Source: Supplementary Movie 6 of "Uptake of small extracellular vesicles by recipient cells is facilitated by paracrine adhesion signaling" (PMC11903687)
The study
The authors add fluorescently labelled sEVs from human tumour cells to living human cells in culture, and use single-particle tracking and super-resolution movies to study how the vesicles interact with the recipient plasma membrane.

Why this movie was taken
It looks at talin-1, a protein that triggers integrin activation, in the recipient membrane near a bound sEV. The recipient is a living PZ-HPV-7 cell (normal human prostate epithelium) expressing talin-1 fused to mEos4b (green, PALM). The sEV comes from PC-3 prostate cancer cells and carries CD63-Halo7 labelled with SaraFluor 650T (magenta, single-particle image). The basal membrane was imaged by TIRF; one merged panel follows a title card. Both channels were recorded at 200 Hz. Each PALM image pools 1002 raw frames (about 5 s), with the window shifted by 30 ms per movie frame; the sEV channel is averaged over 6 frames. Replayed at 30 Hz, about real time. Scale bar 1 µm; no clock is printed.

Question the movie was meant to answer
How is talin-1 distributed in the recipient membrane relative to the sEV, and does this change over time?

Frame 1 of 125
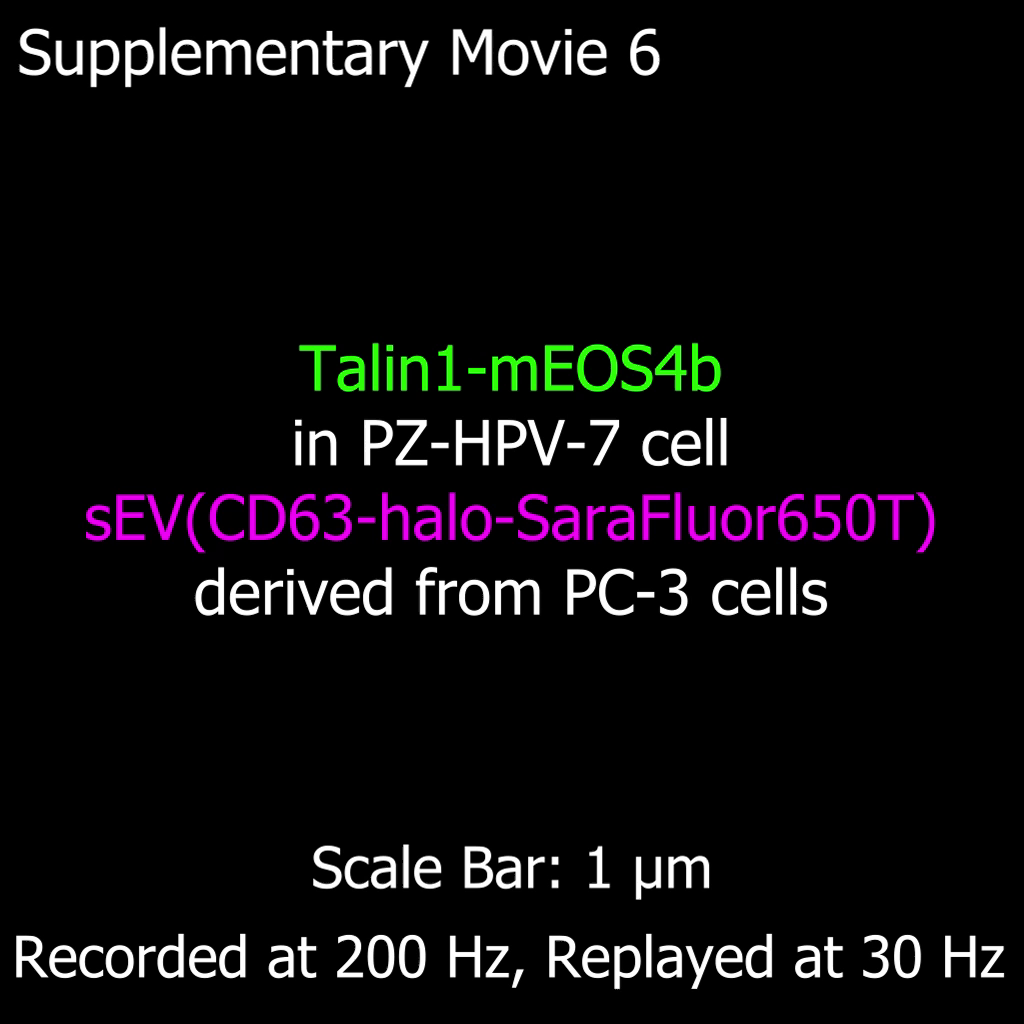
The system is a single tumour-cell vesicle meeting the basal membrane of a living prostate epithelial cell. In resting cells, much of the talin-1 is folded and autoinhibited in the cytosol. Once Rap1 signalling and PIP2 bring it to the membrane and open it, its head binds the integrin β tail and shifts the integrin to a high-affinity state, while its rod links the integrin to actin. Talin-1 is therefore normally concentrated in adhesions where the cell grips its matrix.

An sEV is roughly 50–150 nm across and carries tetraspanins such as CD63, along with integrins of its own that can bind laminin and other ligands. The talin-1 signal here belongs to the recipient, so talin gathering beside the vesicle would suggest that recipient integrins are being engaged there. Its absence would suggest that the vesicle is held in some other way, for example by its own integrins. A chance overlap with an existing adhesion must also be considered. Because each talin image pools about 5 s of localizations, it will show where talin accumulates, not individual brief arrivals.

This frame is only the title card, naming the two labels and cell types, so neither cell nor vesicle is visible and their starting state is still unknown.

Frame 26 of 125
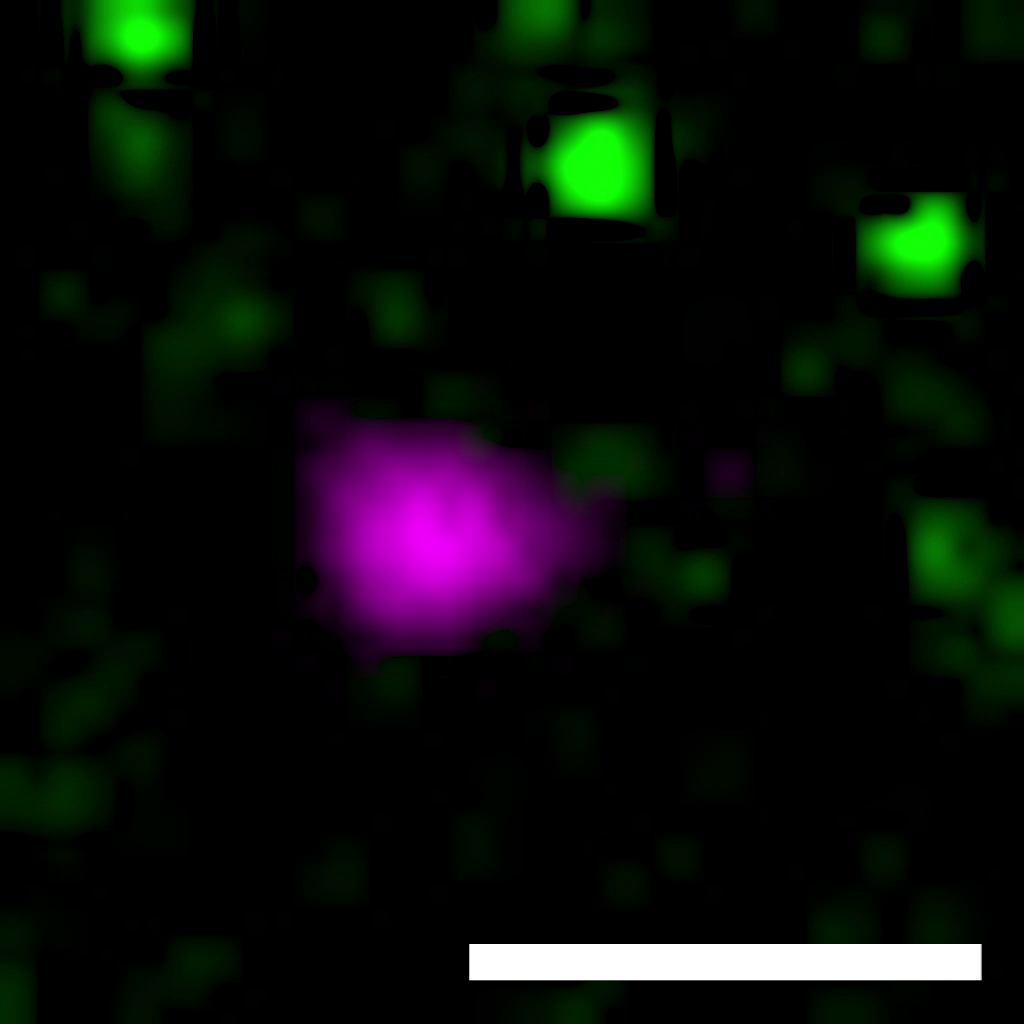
The vesicle is on the basal surface of the prostate cell, and the recipient has not gathered talin-1 beneath it. The CD63 signal is a blur about half a micrometre across, set by diffraction and any motion within the averaging, so the vesicle itself is much smaller and lies near the blur's centre. Almost no talin signal appears there; only weak patches touch its edge or lie just beyond it.

Talin-1 is instead concentrated in a few compact spots, the nearest strong one roughly 0.8 µm away. These are probably small clusters or nascent adhesions where talin is held on integrin tails, although one immobile mEos4b molecule localized repeatedly could look similar. The scattered faint signal fits brief membrane visits.

So far this favours attachment without strong local talin-driven activation of recipient integrins, perhaps through the vesicle's own integrins. Sparse labelling could miss a few talin molecules, and this first view cannot show change.

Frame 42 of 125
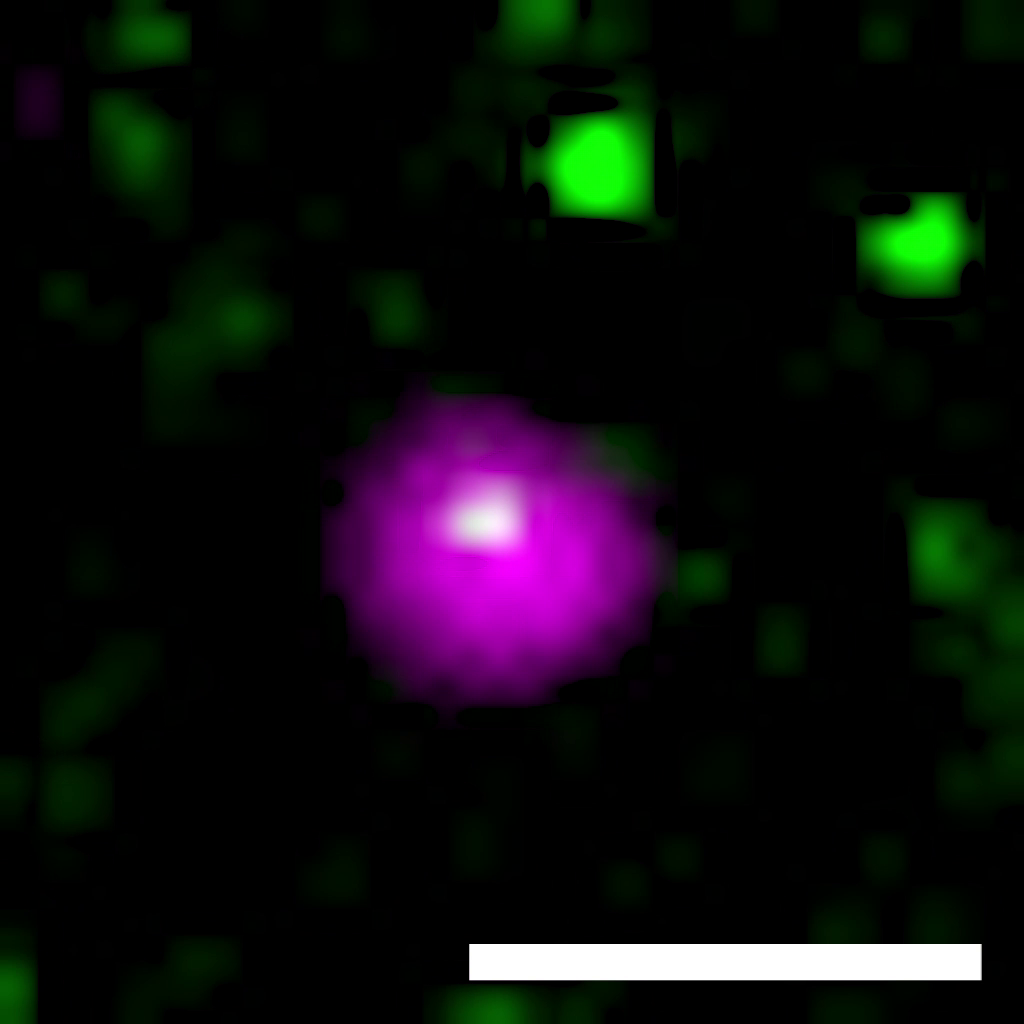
The recipient cell now has talin-1 in its membrane close to the vesicle. A compact talin spot appears within the CD63 signal, strengthens over roughly 0.2 s, then stops growing and stays in place, about 0.1 µm from the vesicle's apparent centre. That centre wanders by a similar distance, so the vesicle seems confined but not rigidly fixed.

The rise probably comes from one or a few talin molecules held at a single site, perhaps on integrin tails, and localized repeatedly for about 0.2 s. Once localized, they stay in the 5 s pool, so the spot's persistence does not show that talin is still there. Photoconversion of talin already present could also make it appear suddenly. In laminin movies made with the same 1002-frame pools, the vesicle image was matched to the middle of the pool (PMC12042775). If that holds here, newly added talin was recorded about 2.5 s after the vesicle image it appears with.

Talin arriving here weakens my argument against recipient integrin engagement. Still, two stronger talin spots persist without a vesicle, so chance overlap remains possible. A third, about 1.2 µm away, fades over the last third of a second as the oldest localizations leave the pool. Another CD63 signal also shows at the edge of the field for a single 30 ms step, probably a passing particle.

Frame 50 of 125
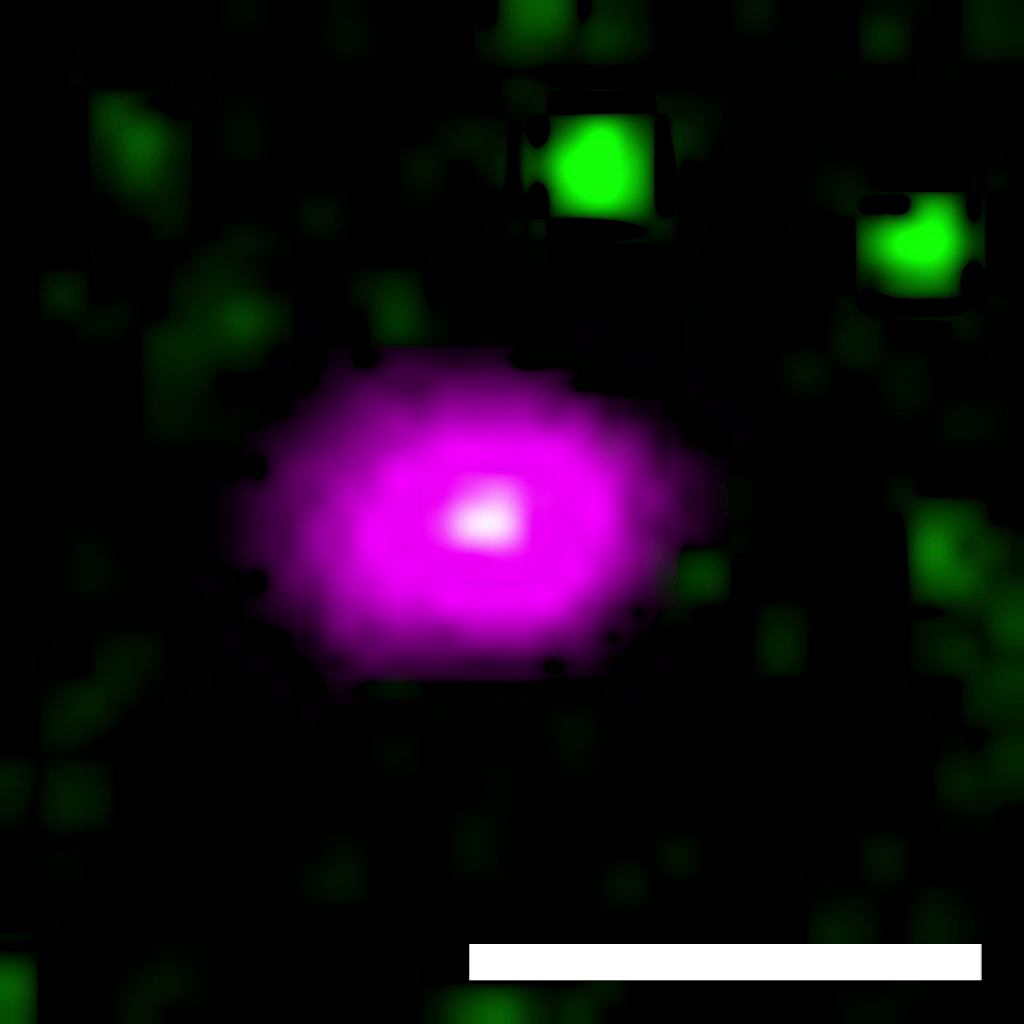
The vesicle stays held at the same site on the prostate cell over about a quarter of a second, and the recipient shows no clear further build-up of talin-1 there. The talin spot keeps its place and size, while the vesicle's apparent centre shifts around it by roughly 0.1 µm and now nearly coincides with it. This fits a vesicle on a short, flexible tether, although localization error probably contributes to the jitter.

The CD63 signal dims twice and recovers more strongly each time. Dye fluctuations or small changes in height within the evanescent field could cause this; a gain of CD63 is unlikely. The talin spot stands out more during the dimming only because the vesicle signal weakens. Once, a separate CD63 signal shows at the edge of the field, about 0.9 µm away, and is gone 30 ms later, so it was probably not bound.

The talin cluster that was fading about 1.2 µm from the vesicle now disappears, after roughly 0.4 s of visible loss, as the oldest localizations leave the pool. Clusters without a vesicle are therefore temporary too. With only about 5% of the pool replaced since my last note, the steady spot cannot yet distinguish stable integrin-bound talin from a brief visit.

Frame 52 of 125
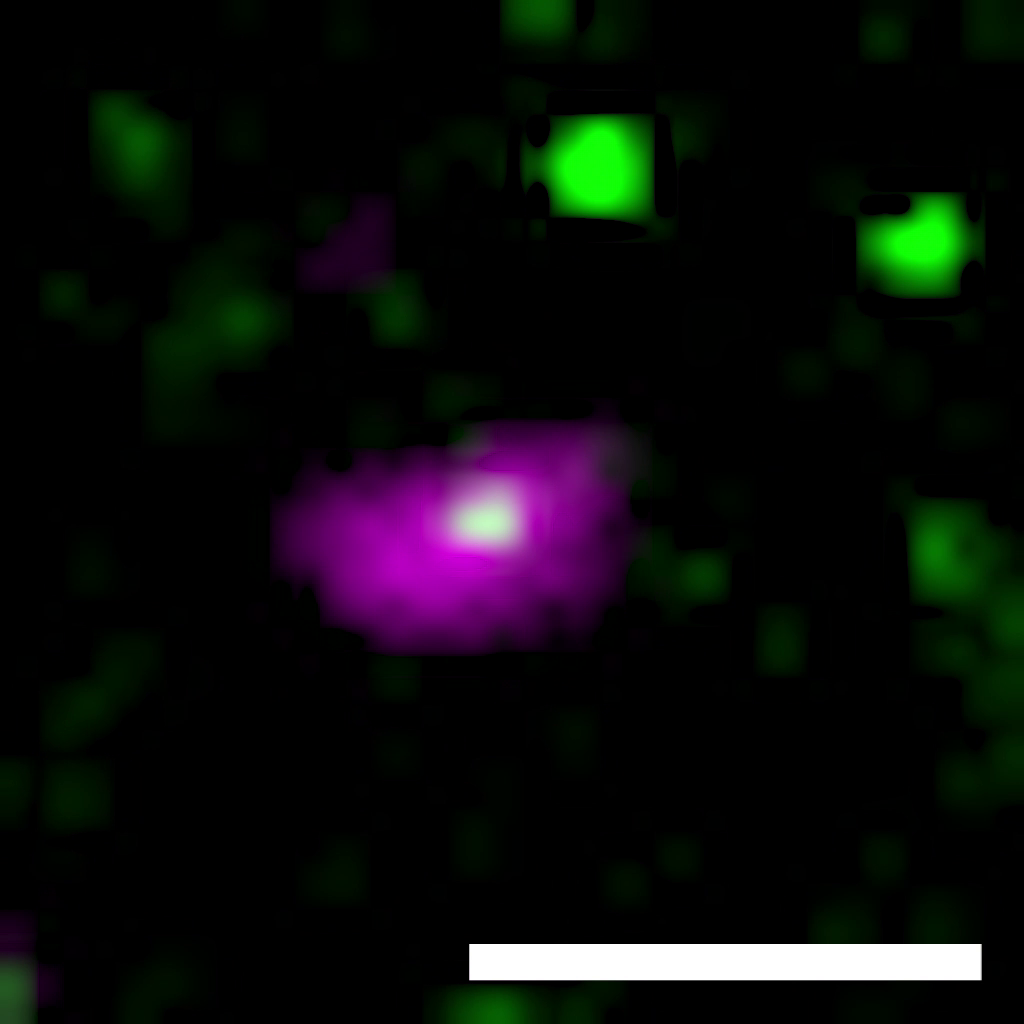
The vesicle remains at its site on the prostate cell, while its CD63 signal falls sharply within a single 30 ms step and the recipient's talin-1 spot beside it does not change. So fast a drop, like the earlier dimming that recovered, probably reflects dyes on a few CD63 molecules going dark together, or the vesicle tipping or lifting slightly within the evanescent field. Detachment is not supported, because signal remains at the same place.

The vesicle's apparent centre now lies roughly 60 nm to one side of the talin spot. This fits continued jitter on a flexible attachment, although a dimmer vesicle is also located less precisely. Faint talin patches around its edge are probably unmasked by the dimming rather than newly recruited. Only about 1% of the talin pool has been replaced in 60 ms, so the steady spot still says little about how long talin stays bound.

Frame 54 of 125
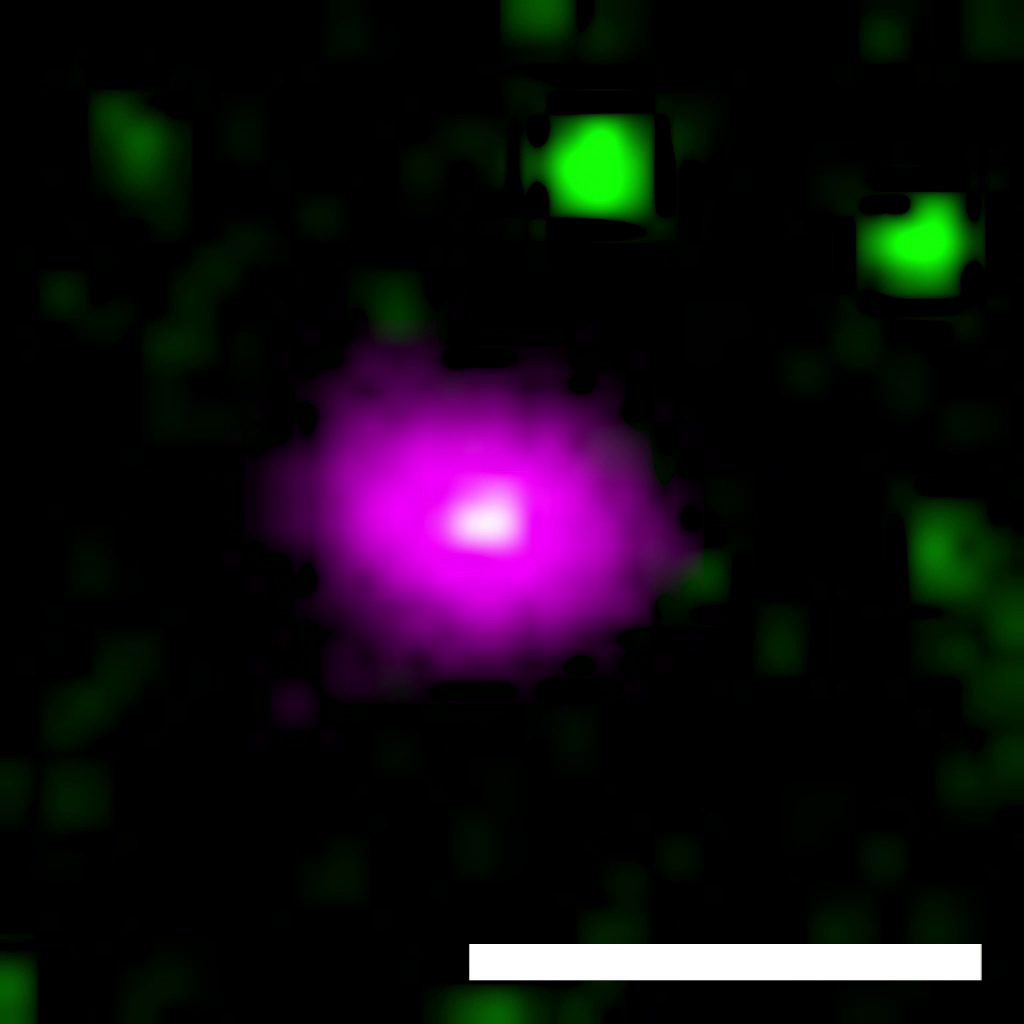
The vesicle is still held at its site on the prostate cell: its CD63 signal returns over two successive 30 ms steps, to about twice its dimmed strength and at the same place. This recovery strengthens the case against detachment, since a lost vesicle would be unlikely to be replaced at the same spot within 60 ms. Dyes recovering from dark states, or the vesicle settling back toward the coverslip, would both explain it; new CD63 would not.

As the signal returns, the vesicle's apparent centre moves from 60–80 nm away to within a few tens of nanometres of the recipient's talin-1 spot, which keeps its place and size. The closer match is probably tethered jitter plus better localization of a brighter vesicle, rather than talin being drawn in. Farther off, a weak talin patch fades as old localizations leave the pool, so there is still no evidence of further talin recruitment at the vesicle.

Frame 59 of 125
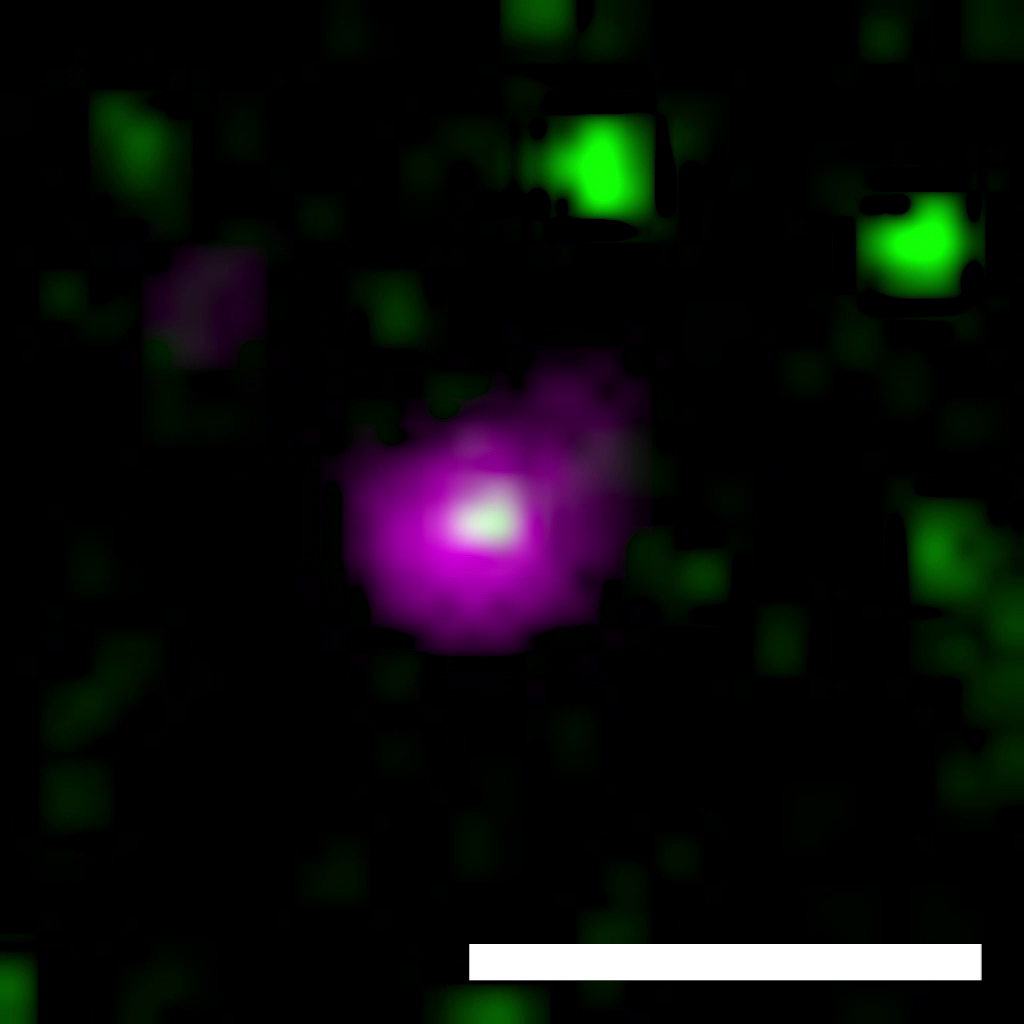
The vesicle remains held over the same small patch of prostate-cell membrane for another 150 ms, and the recipient adds no clear talin-1 beneath it. The CD63 signal first climbs to its strongest so far, then falls by about 40% in one 30 ms step and by a similar fraction in the last step, while remaining in place. At the peak a faint streak of CD63 reaches the edge of the field, so a passing particle may have added some light. Because similar dimmings have already reversed, dye blinking or a small change in height within the evanescent field is more likely than release. The vesicle's apparent centre moves up to roughly 0.1 µm from the talin spot and returns close to it, as expected for tethered jitter plus localization error.

The talin spot itself is steady and merely less masked. Away from the vesicle, one of the two remaining strong talin clusters begins to narrow as old localizations leave the pool. Its earlier talin may have unbound, moved or bleached; the spot at the vesicle is too recent for this turnover to test.

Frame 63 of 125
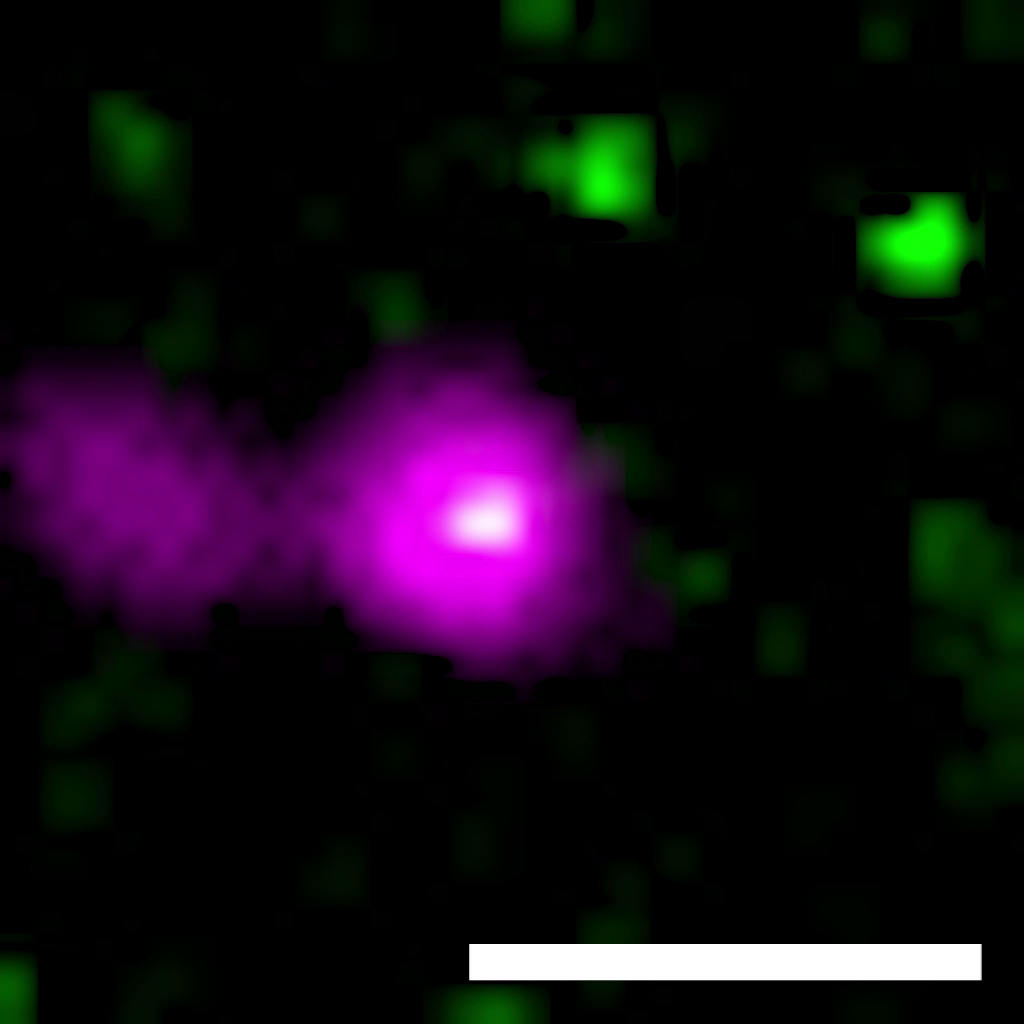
The vesicle remains attached at the same site on the prostate cell, and its CD63 signal recovers sharply in the last 30 ms, as expected for dye blinking or small height changes rather than release. Its image stretches briefly midway, then rounds up with its apparent centre about 50 nm from the recipient's talin-1 spot. That spot keeps its place and size; it looks whiter only because the CD63 signal over it is stronger.

In that same last step another, weaker CD63 signal appears about 0.7 µm away, with almost no talin beneath it. It is closer than the brief signals seen earlier at the edge of the field and similarly clear. It could be another sEV diffusing into the evanescent field, since free vesicles can cross such distances in tens of milliseconds, or stray labelled material or noise. Splitting of the held vesicle is unlikely, because its own signal rises. One appearance cannot establish binding.

Elsewhere, the narrowing talin cluster weakens further as older localizations leave the pool.

